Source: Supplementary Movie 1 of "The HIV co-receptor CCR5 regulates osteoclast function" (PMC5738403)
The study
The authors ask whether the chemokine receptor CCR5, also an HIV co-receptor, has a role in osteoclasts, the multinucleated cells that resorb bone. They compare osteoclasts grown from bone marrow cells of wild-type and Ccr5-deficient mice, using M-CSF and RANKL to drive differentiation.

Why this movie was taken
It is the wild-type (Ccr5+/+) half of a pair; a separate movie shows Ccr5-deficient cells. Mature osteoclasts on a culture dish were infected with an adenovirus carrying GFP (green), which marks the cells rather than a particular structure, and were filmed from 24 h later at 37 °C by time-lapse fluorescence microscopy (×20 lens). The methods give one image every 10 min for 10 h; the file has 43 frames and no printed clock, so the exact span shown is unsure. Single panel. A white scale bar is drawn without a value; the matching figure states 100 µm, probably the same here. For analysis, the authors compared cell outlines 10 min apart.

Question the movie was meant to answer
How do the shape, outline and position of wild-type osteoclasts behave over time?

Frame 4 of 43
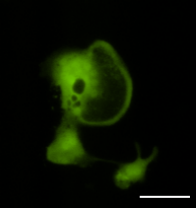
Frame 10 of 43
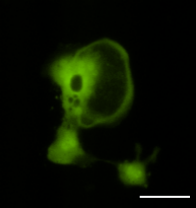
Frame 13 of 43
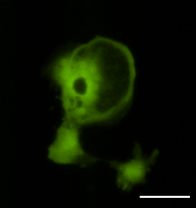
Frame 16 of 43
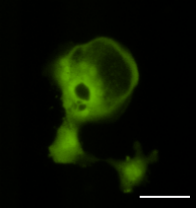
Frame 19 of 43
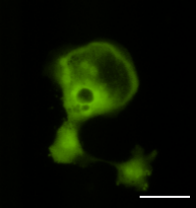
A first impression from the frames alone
The two ends of one lamella take turns, and retraction passes along the edge from near end to far end in both cycles. Seen: the near end loses its crisp rim and draws in (frames 10-19) before the far end does (16-25). It re-forms a crisp rim (20-28) before the far end re-advances (27-37), then retreats again (30-43), followed by the flank (from 37) and the apex (38-43). The order repeats, with a recurrence of about 20-23 frames (roughly 3.5 h at 10 min per frame). Known: podosome belts turn over within minutes, and actin or RhoA activity in other cells can travel as lateral waves. Inference: the edge may be an excitable or mechanically coupled system in which a contraction state moves along the belt, with both ends sharing limited cytoplasm, membrane or tension. That is more specific than general motility, but two cycles cannot prove a rhythm.

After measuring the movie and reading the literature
Osteoclast edge advance swings back and forth
In one filmed bone-resorbing cell the zone of outward growth slid along the edge one way and then back once, while withdrawal reached the near end before the far end in two of two rounds but passed along the edge between them in only one.

What cannot be claimed comes first. There is one wild-type cell, with two rounds of withdrawal and one reversal of the advancing zone. The lag between the two ends is no stronger than in randomised slow signals (p=0.48), so no rhythm or fixed lag is shown. The reversal itself was not tested against random signals. Mechanism is untested, because GFP fills the cell and marks neither podosomes nor contraction.

A large osteoclast spreads a thin, bright-rimmed lamella from one side of its cell body. The first reader saw the near end withdraw before the far end, twice, and proposed a contraction state travelling along the edge.

The order of the ends is real in 2 of 2 rounds. The near end peaks at frames 6-8, withdraws fastest at 16-17, returns at 20-25 and withdraws again from 28; the far end peaks at 13-15, withdraws until about 25, returns at 28-36 and withdraws from about 38. Drift and fading do not explain it.

Passage along the edge holds in only 1 of 2. In round 1 the flank loses at most 1 pixel while both ends lose 8-14; the near patch spreads towards the cell body and the far patch the other way. One line through both gives a false wave. Round 2 is a continuous sweep, although the far tip withdraws no later than its neighbour and the faint-skirt measure does not confirm the sweep beyond the flank.

The first reader missed that the advancing zone moves far to near (frames 5-27) and then near to far (22-38). This holds for three thresholds and two centres. It is not perfectly clean: the windows overlap, both ends advance together in frames 1-5, and the near tip starts before its neighbour. A swinging sector would make the ends take turns without a one-way wave; that is inference. Sharing of limited material has weak support.

The one comparable movie, a Ccr5-deficient cell, shows shifting zones without a fixed order seen: 0 of 1.

The source paper plots such zones for this cell every 50 minutes in Fig. 3a but reports averages. Its maps resemble mine at every fifth frame; by eye, the photographs above them are out of movie order.

The nearest paper opened, PMC3914813, already describes protrusions travelling laterally in different directions. What is left as new is one slow, once-reversing example in an osteoclast: a new case of a known kind, of low interest until repeated in more cells.

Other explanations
1) One-way contraction wave along the belt (first reader), about 10%. FOR: near before far 2 of 2, lag 8 frames r=0.70, continuous sweep in round 2. AGAINST: 1 of 2 rounds lacks passage, near patch runs the other way, advance reverses, surrogate p=0.48. No contraction reporter, so contraction itself is untested.
2) Ends compete for limited cytoplasm, membrane or tension, about 12%. FOR: ends roughly out of step. AGAINST: correlation of upper and lower area changes about -0.2, total area not constant (about 5560 to 7330 px). Tension not measured.
3) Nuclei-rich cell body and vacuole shifting towards the withdrawing end drive it, about 8%. FOR: bright cytoplasm fills the withdrawing sector and the vacuole is displaced. AGAINST: may be a consequence; order not measured.
4) Imaging artefact, <5%. AGAINST: checks. Fixed-centre angles can turn shape change into apparent travel; the two centres tested in a check lie only about 5 px apart, though a check gave similar peak times from centres up to 20 px away.
Excitable edge dynamics able to travel either way are compatible with the best explanation but not testable here.

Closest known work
NEAREST: PMC3914813 (opened by passages), which describes lateral waves round spreading cells and the Machacek-Danuser 'V-state', bulges that split and travel laterally in different directions. Same: protrusion travelling along the edge in either direction. Differs: other cell types, cycles of about 1-10 min. LEFT AS NEW: only the hour-scale, once-reversing example on one osteoclast. The original papers it cites were not opened.
PMC5979552 (opened by passages): osteoclast actin flow and proposed actin waves in sealing-zone formation; no hour-scale edge wave in passages read.
PMC5482982 (opened by passages): osteoclasts on bone moving with a crescent actin zone at the leading edge; persistent direction.
PMC7380942 (opened by passages): Rho/Rac waves in breast cancer cells, front to rear, not along one edge.
PMC3900720 (opened by passages): Myo9b and Rho in osteoclast podosome belts and motility; no edge sequence.
PMC3305346 (abstract only): curvature waves in Dictyostelium.
PMC10202956 (abstract only): podosome-cluster waves.

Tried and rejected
One-way wave: rejected for round 1 (flank gap, opposite slopes). One slope through all round-1 angles gave an apparent near-to-far wave (+0.072, r=0.79); rejected because it joins two patches across a flank that does not withdraw. Rhythm: two events, p=0.48. Area seesaw: weak anticorrelation only. A check areas at T=20 and 40 labelled background in most frames; discarded. A check edge search was cut at 75 px; replaced by checks. In a check the near-end minimum and second peak from -45 to -75 degrees hit the search limit (f34) and are not used. Slope p-values in a check not used: neighbouring angles are not independent. Mutant polar map near +30 degrees includes an attached small cell; outline maps used instead, though they include it too. No hit for saltatory osteoclast migration by podosome rings.

